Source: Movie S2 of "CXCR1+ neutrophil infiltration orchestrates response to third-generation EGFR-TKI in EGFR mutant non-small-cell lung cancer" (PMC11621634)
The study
The authors study immune cells in EGFR-mutant non-small-cell lung cancer treated with third-generation EGFR inhibitors, using patient samples, cell culture and mice. Here, male nude mice carry subcutaneous tumours grown from PC-9_OR, an osimertinib-resistant line of human PC-9 lung cancer cells. Treatment began at about 200 mm³: osimertinib (EGFR inhibitor, 2.5 mg/kg orally, daily) and/or reparixin (allosteric blocker of CXCR1 and CXCR2, 25 mg/kg intraperitoneally, every two days).

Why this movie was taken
To follow neutrophils inside tumours of living mice with the DAOSLIMIT intravital microscope. Labels were injected: WGA (blue; the paper does not say what it marks, but this lectin commonly outlines vessel walls and cell surfaces), anti-CXCR1 (green) and anti-Ly6G (magenta, neutrophils). Overlapping signals look white. Four labelled panels: PC-9_OR alone (top left, presumably PBS control), plus osimertinib (top right), plus reparixin (bottom left), plus both (bottom right). Regions were chosen at random. Sessions lasted hours; frame interval and scale are not given.

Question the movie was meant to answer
How are CXCR1- and Ly6G-labelled cells distributed, and how do they behave over time, under each treatment?

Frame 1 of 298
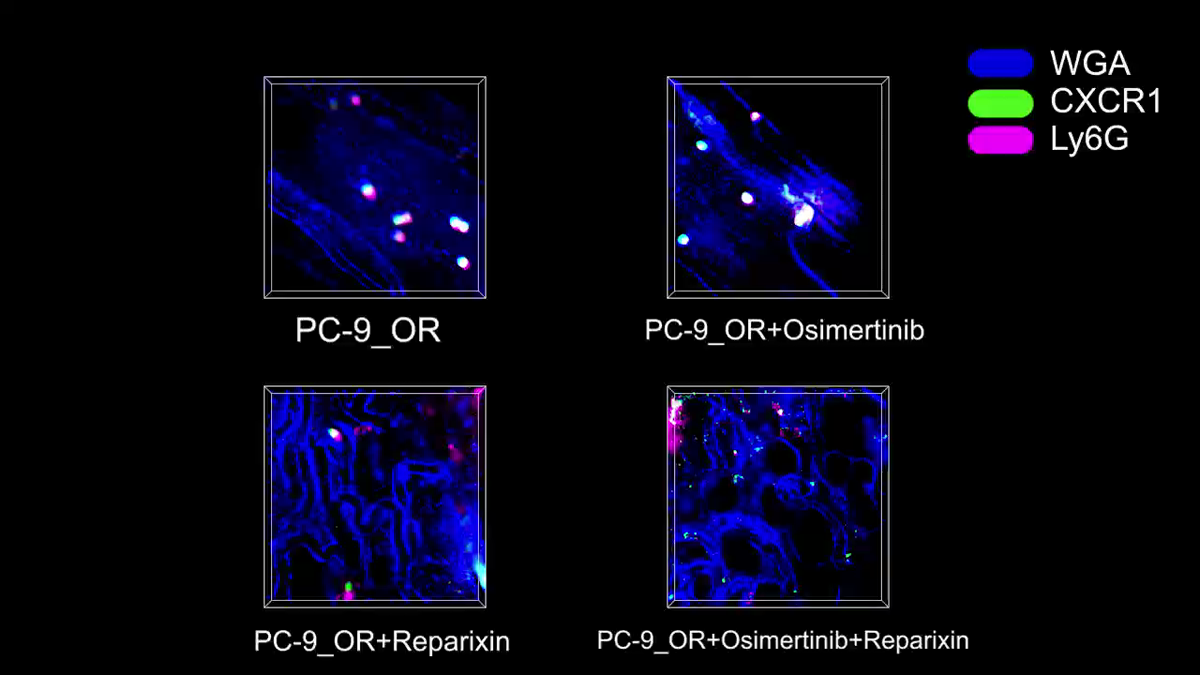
These are living xenografts in which unlabelled human PC-9_OR cells share a mouse stroma with vessels, probably outlined here by WGA, and host neutrophils marked by Ly6G. Nude mice lack mature T cells but keep neutrophils. Neutrophils normally arrive in blood, slow and adhere to endothelium, then crawl out along chemokine gradients read by CXCR1 and CXCR2. Tumour-derived human CXCL8 is a plausible attractant: mice lack that gene, but knockout work indicates that mouse neutrophils sense it mainly through CXCR2, while studies disagree on whether mouse CXCR1 responds (PMC4521788). Reparixin blocks receptor signalling without necessarily removing the receptor, so CXCR1 labelling reports presence, not activity.

At the start, the untreated tumour holds several compact bodies carrying both Ly6G and CXCR1, consistent with receptor-bearing neutrophils. The osimertinib tumour has similar cells, some with little Ly6G, plus a larger double-labelled mass against a WGA-rich strand, perhaps clustered neutrophils. Under reparixin alone, few distinct double-labelled cells lie among dense, paired WGA outlines resembling vessel walls. With both drugs, CXCR1 and Ly6G appear mostly as scattered specks smaller than those cells, possibly fragments, platelets or antibody aggregates, with a bright patch at one edge. Randomly chosen regions with such different architecture cannot establish a drug effect, and one frame cannot separate adherent, crawling and circulating cells.

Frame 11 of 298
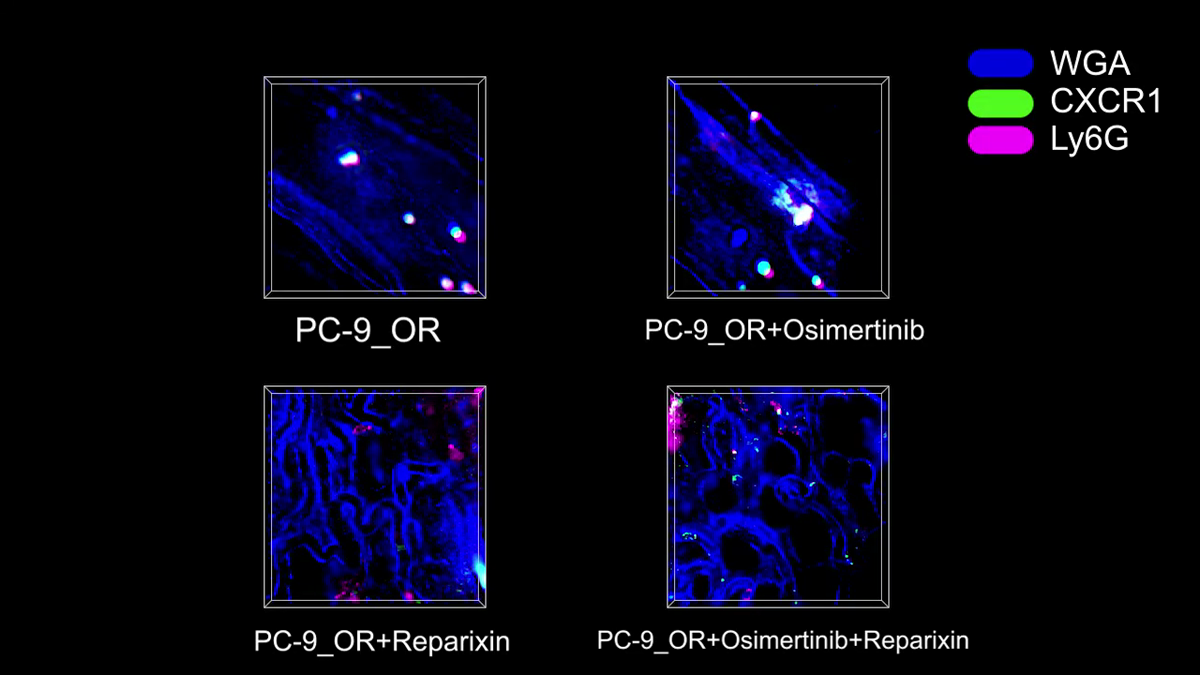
Flow is probably already carrying cells through these tumours, past a few that are held. In the untreated tumour, most double-labelled cells can be matched from one recorded state to the next: each moves about six cell diameters in much the same direction, parallel to the WGA-lined strands, which stay put. Independently crawling cells would not be expected to step so alike, so carriage is likelier, although the unknown interval leaves the speed open.

Under osimertinib, the large mass and one cell on a nearby WGA strand remain, consistent with firm adhesion or trapping, while other cells turn over around them. Granular signal brightens along the strand, then fades there and strengthens beside the mass, as if one patch had moved down the strand. Platelets or cells passing through a vessel, perhaps blurred by the strand, could produce this.

Under reparixin alone, the initial bright cell gives way to other labelled bodies, which are then gone, suggesting brief transit; many combination-treated specks persist, fitting lodged material.

The CXCR1 and Ly6G signals often sit side by side, so cells I called Ly6G-poor may be double-positive cells displaced between channels.

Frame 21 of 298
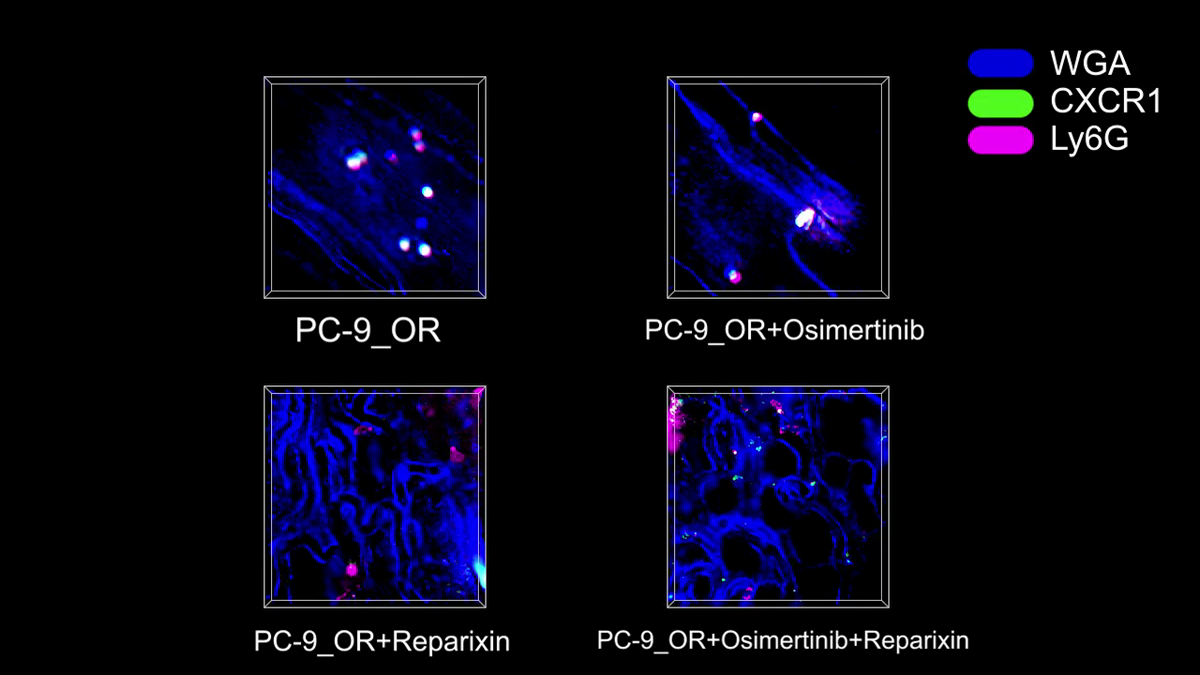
Under osimertinib, material passes along the WGA-lined strand while the double-labelled mass stays anchored. The granular CXCR1/WGA-rich signal, earlier farther up the strand and then beside the mass, now appears just beyond it and then largely disappears, leaving the mass more compact. Because the signal came from upstream, that order fits cells, platelets or fragments carried past the mass better than shedding from it; labels alone cannot tell which. The cell on the thin strand also stays, probably adherent, whereas the surrounding free cells are replaced and only one remains.

In the untreated tumour, double-labelled cells keep stepping downstream by similar distances while newcomers enter behind, ending slightly more numerous. This ordered advance again favours carriage over crawling.

Under reparixin alone, a CXCR1/Ly6G body appears with its labels side by side, then another near the same spot with the same label order but fainter CXCR1. Both carry both labels, so neither points to a Ly6G-negative population; they could be two cells passing along one path. With both drugs, most specks remain lodged, though those bearing CXCR1 are becoming fewer or fainter.

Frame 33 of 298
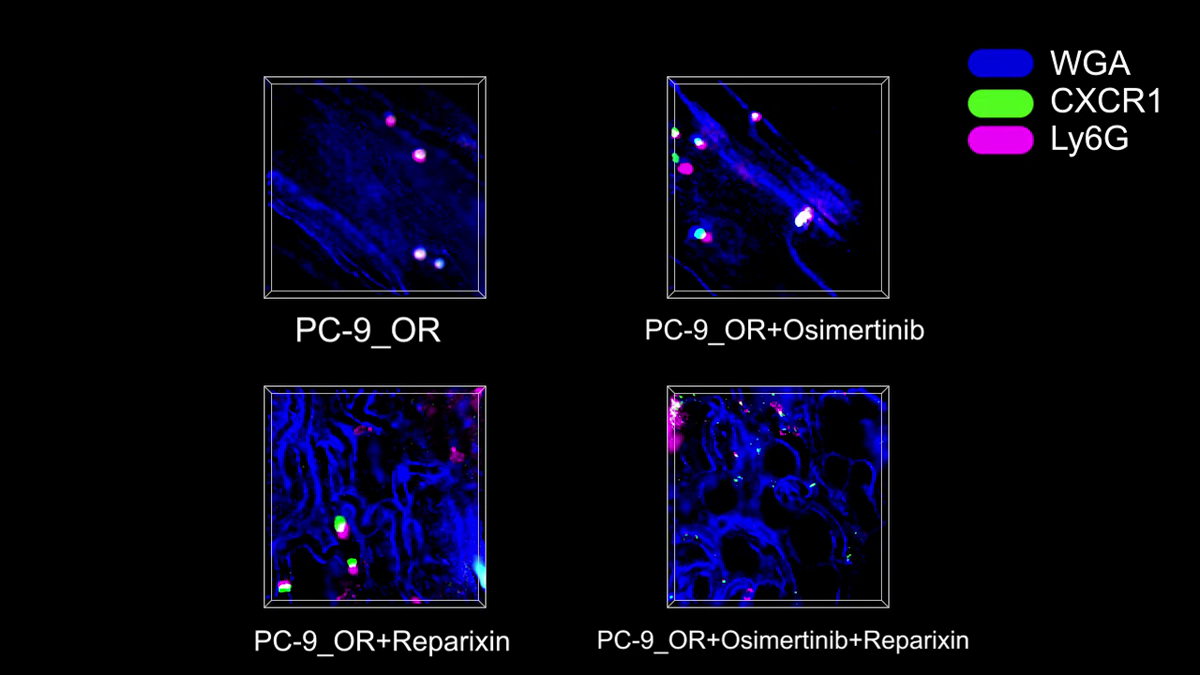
Labelled cells keep passing through three of these tumours, and their numbers fluctuate in bursts. Free cells in the osimertinib tumour fall to traces at the edge, then several double-labelled cells arrive together. The anchored mass and the thin-strand cell outlast this turnover, which strengthens the case for adhesion or trapping. In the untreated tumour, cells step downstream and out while fewer enter, going from about seven to four, so a single count says little about treatment.

Reparixin alone does not stop CXCR1-bearing cells from entering: one CXCR1/Ly6G pair gives way to three others, one at a site occupied earlier, perhaps along a shared vessel path. The label order in the first pair is the reverse of that in two of the later ones. A fixed channel misalignment would not reverse, so these are probably single cells moving in different directions between channel exposures, as limbs of a winding capillary would impose, though touching neighbours remain possible.

With both drugs, most specks stay lodged and no clear cell-sized visitor appears.

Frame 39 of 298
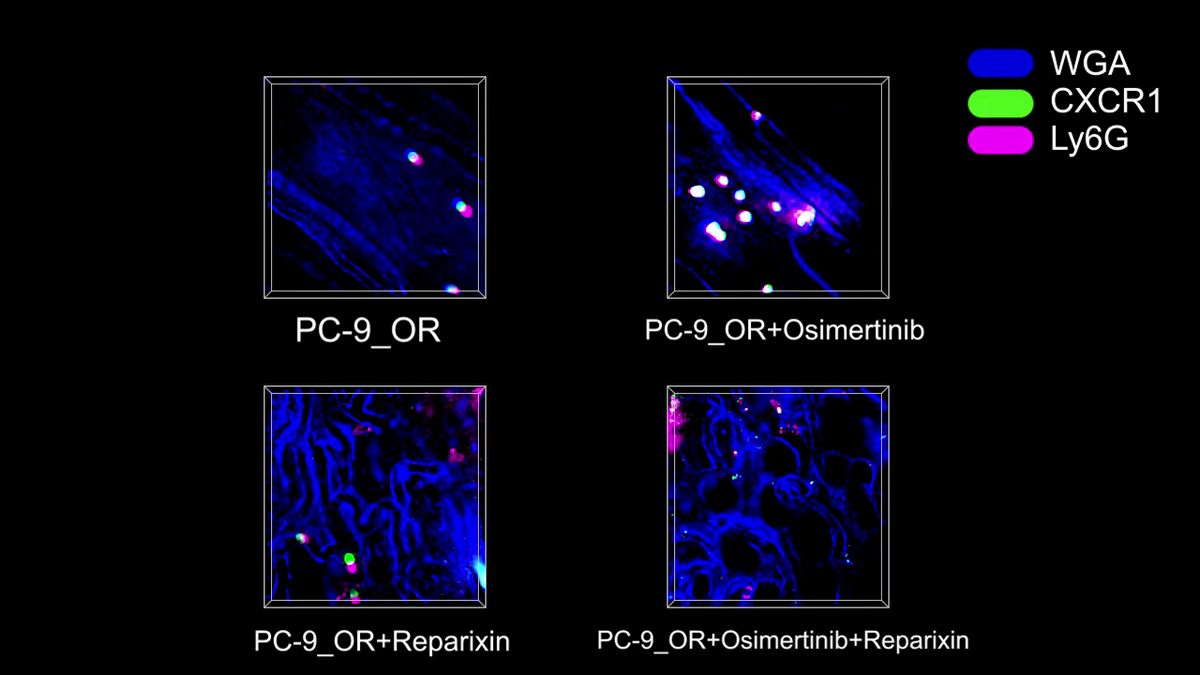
Labelled cells now arrive as a group beside the anchored mass in the osimertinib tumour. In one recorded step, the cells near the far edge give way to seven or so bodies, one large enough to be a pair, mostly between that edge and the mass. Most edge cells can be matched to sites about six cell diameters farther on in a shared direction, so the group is probably being carried rather than arresting here. CXCR1 and Ly6G overlap closely in most of them, so they moved little between channel exposures. The mass gains a looser Ly6G-rich margin, perhaps from cells passing beside or beneath it, while the thin-strand cell remains.

The untreated tumour goes from four cells to three as the cells step downstream. One now lies close to an earlier position, but it is probably a follower stepping into its predecessor's place rather than a retained cell.

Under reparixin alone, one CXCR1/Ly6G pair reappears at almost the same site with the same offset. A separation of nearly a cell diameter implies motion between exposures, so a successor on the same path is likelier than one stationary cell.

With both drugs, several specks fade, but others remain lodged and no clear cell-sized visitor appears.

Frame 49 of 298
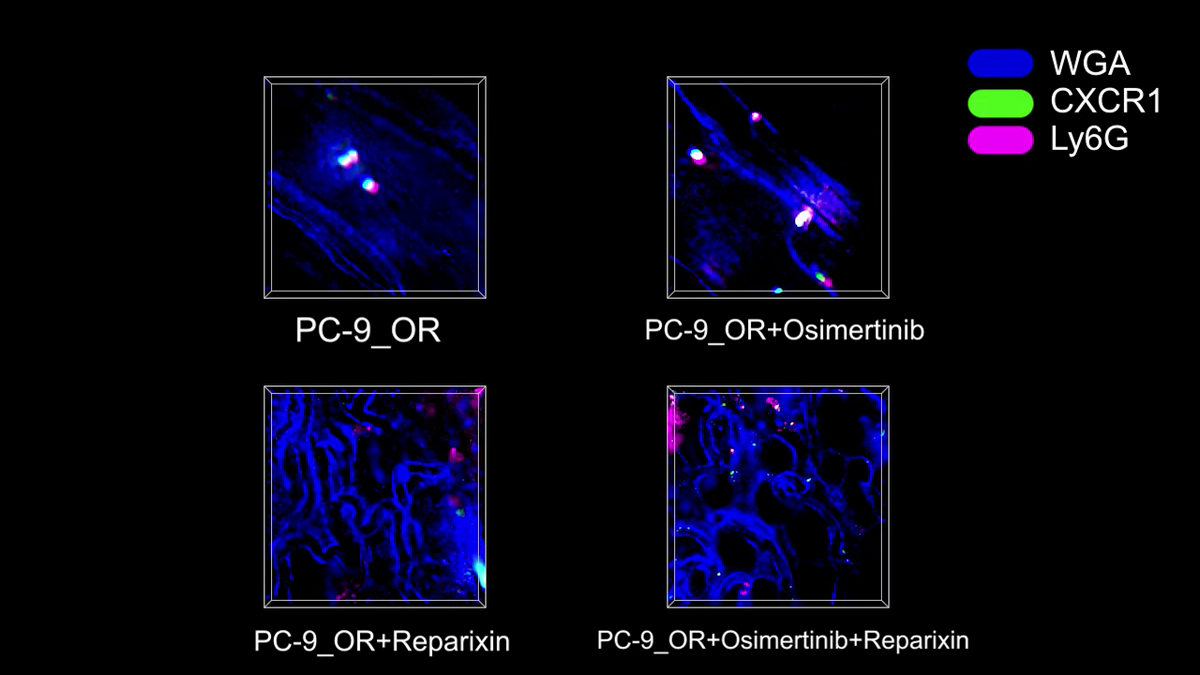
The group of double-labelled cells beside the anchored mass in the osimertinib tumour keeps moving rather than arresting. It gives way to a similar number of cells beyond the mass, nearer the opposite margin, and then nearly all are gone. Most members fit a step of similar length and direction, so this is probably a loose convoy carried through a vessel, though replacement by a second burst is not fully excluded. The mass loses its loose Ly6G-rich margin as they leave, suggesting the margin came from passing cells, while faint granular signal remains along the adjoining WGA strand. The thin-strand cell stays, and a separated CXCR1/Ly6G pair now lies on the branch below the mass.

In the untreated tumour, the older cells step out downstream while newcomers enter upstream, leaving two close together.

Under reparixin alone, a pair lies near the previous site while its neighbours are gone, its Ly6G signal stretched along the same direction as its offset, as expected of a cell moving during exposure. Then it too disappears, so successive passers are likelier than retention. With both drugs, many specks remain lodged and no clear cell-sized visitor appears.

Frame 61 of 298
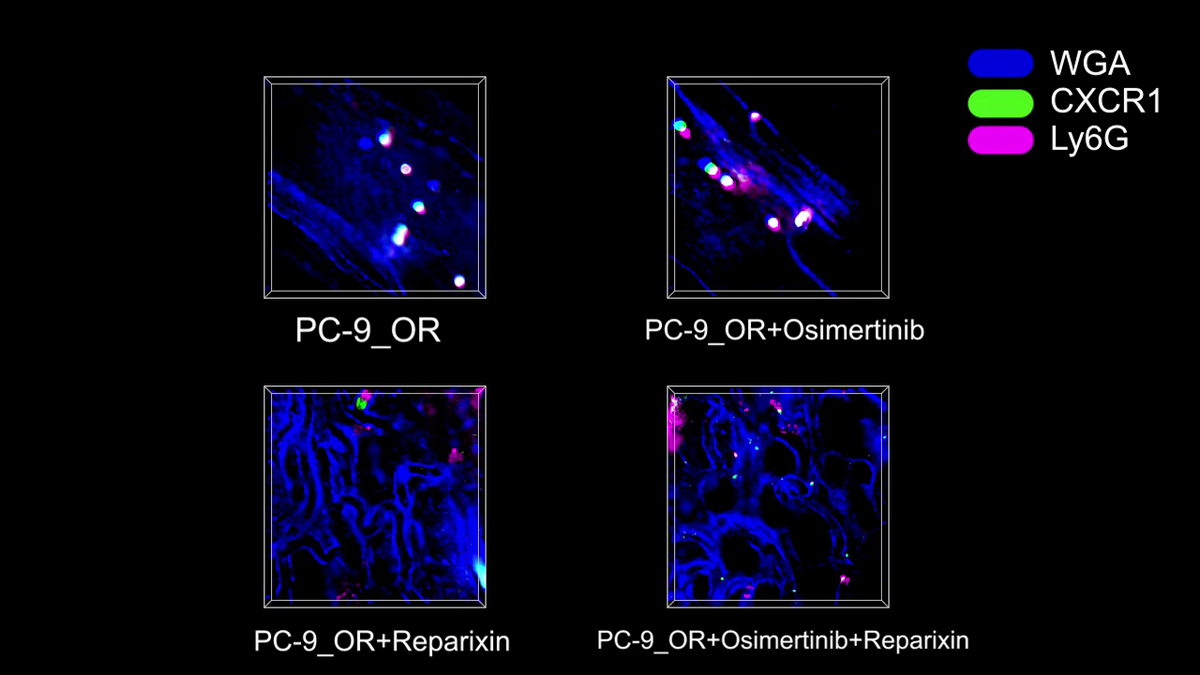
Labelled cells in the untreated tumour travel as a clear procession. The two cells there at the start, with later arrivals entering behind, appear to advance by mostly similar steps parallel to the WGA-lined strands, ending as five spaced bodies. Such order suits carriage or rolling in an unresolved vessel better than independent crawling, although the interval is unknown. Two bodies with WGA alone are probably other cells bearing its sugars.

Under osimertinib, cells entering at the edge probably move down the strand toward the anchored mass, with granular material beside them; the mass and thin-strand cell stay.

Under reparixin alone, two CXCR1/Ly6G bodies appear, and in the next state one of those sites again holds a pair with nearly the same offset. Label separation implies movement between exposures, so this is probably a successor in the same narrow channel, though a held pair of touching cells is not excluded. With both drugs, a small double-labelled body enters at the margin and is then about two cell diameters farther inside, the best candidate yet for a visiting neutrophil.

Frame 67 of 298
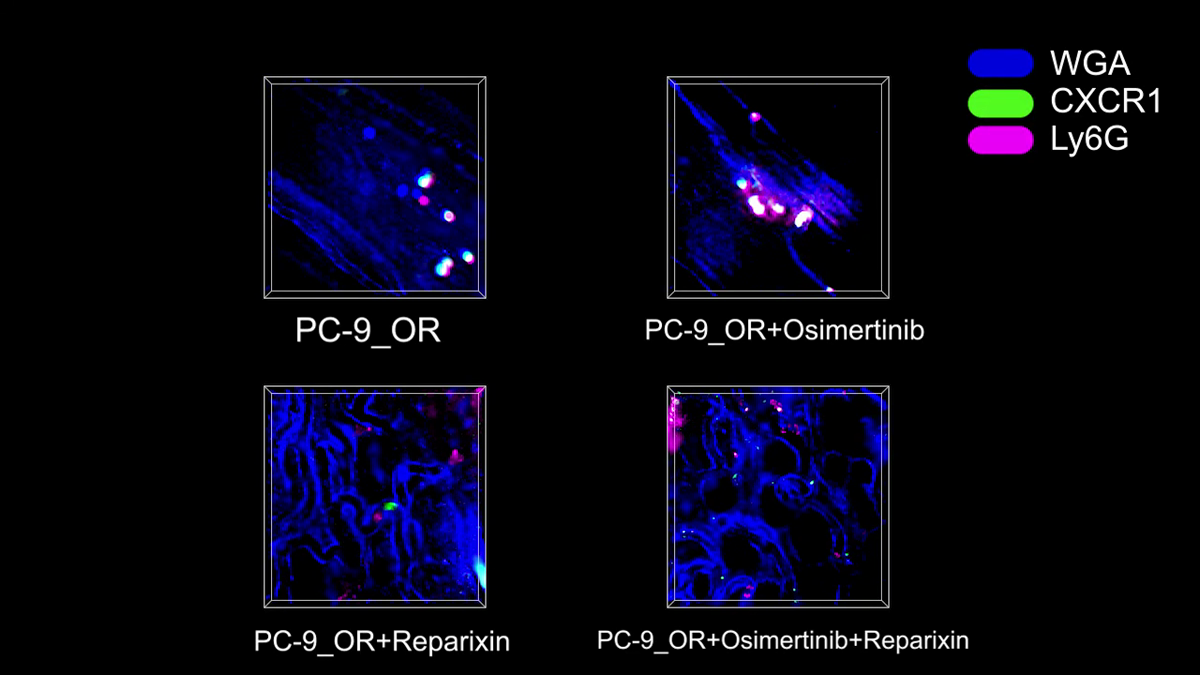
The untreated tumour's labelled cells are probably being carried together by slow flow. Four double-labelled bodies keep their order and spacing as they advance one similar step, while the elongated one keeps its shape and the leader leaves the field. A WGA-only body appears to make the same step, and the WGA-lined strands do not shift. Independently crawling neutrophils would be expected to vary in speed, so this favours carriage in an unresolved vessel over crawling, though rolling remains possible. A new Ly6G body without clear CXCR1 sits beside a WGA body, perhaps one moving cell split between channels or a CXCR1-low neutrophil.

Under osimertinib, the cells on the strand draw close to the anchored mass in a row surrounded by granular Ly6G. They fit one ordinary downstream step each, and the cell that was nearest the mass is probably the one now at the far end of the branch, so nothing here requires a queue. The thin-strand cell stays.

Under reparixin alone, the earlier pair is gone and a flattened CXCR1 body with nearby Ly6G lies in an arched part of the vessel-like network, probably another passing cell. With both drugs, the candidate visitor has left its last site, and faint Ly6G lies one similar step farther on, probably the same cell dimmed.

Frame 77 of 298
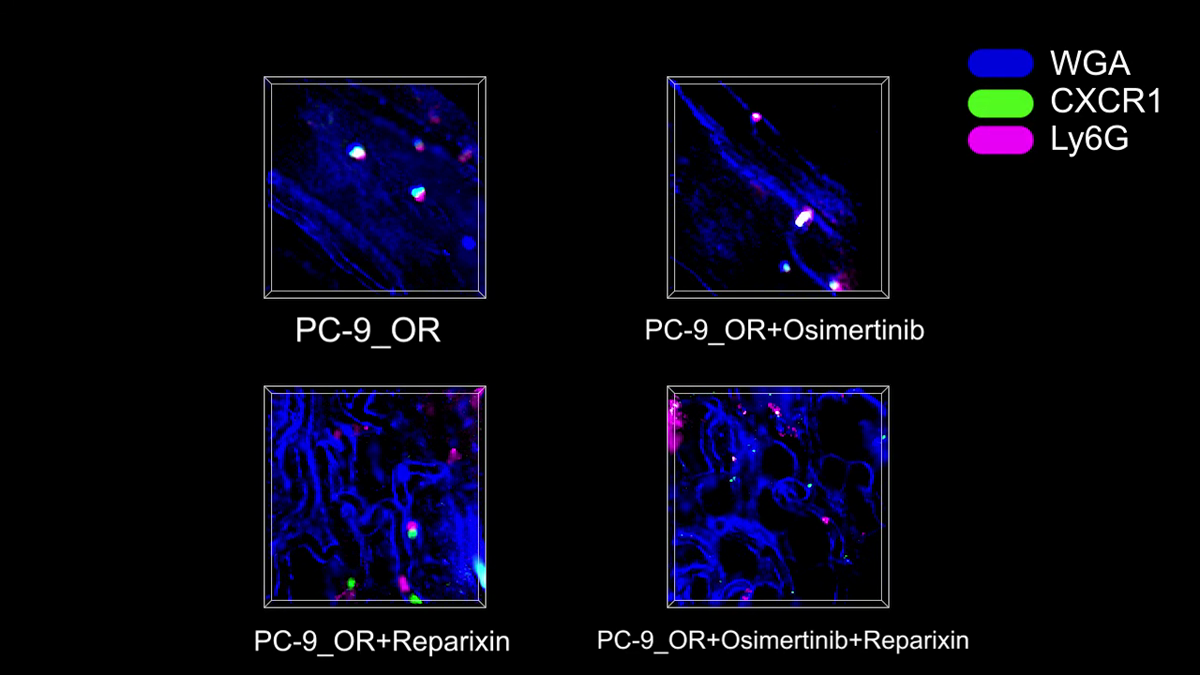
The osimertinib tumour's row of cells passes the anchored mass without evident holdup. The row first merges with the mass into one large double-labelled cluster amid granular Ly6G; a step later the compact mass remains, while one cell is free nearby and another lies in granular Ly6G at the far end of the branch, about one ordinary step beyond the cluster's edge. Overlap in passing explains this as well as any pile-up, although individual cells cannot be separated inside the cluster. The thin-strand cell stays.

In the untreated tumour, most of the procession leaves downstream, and successors make similar steps parallel to the strands, supporting slow carriage.

Under reparixin alone, a burst of CXCR1/Ly6G bodies arrives and is replaced at other sites within one step, so receptor-bearing cells still enter. Their offsets point different ways at once, so a fixed channel displacement cannot explain them all; cells moving along differently oriented channels could.

With both drugs, a cell-sized, mostly Ly6G-labelled body reappears and steps along a curved double WGA outline by about two cell diameters each time. It is probably the visitor that entered at the margin, crawling or carried slowly in a narrow vessel; most specks stay lodged.

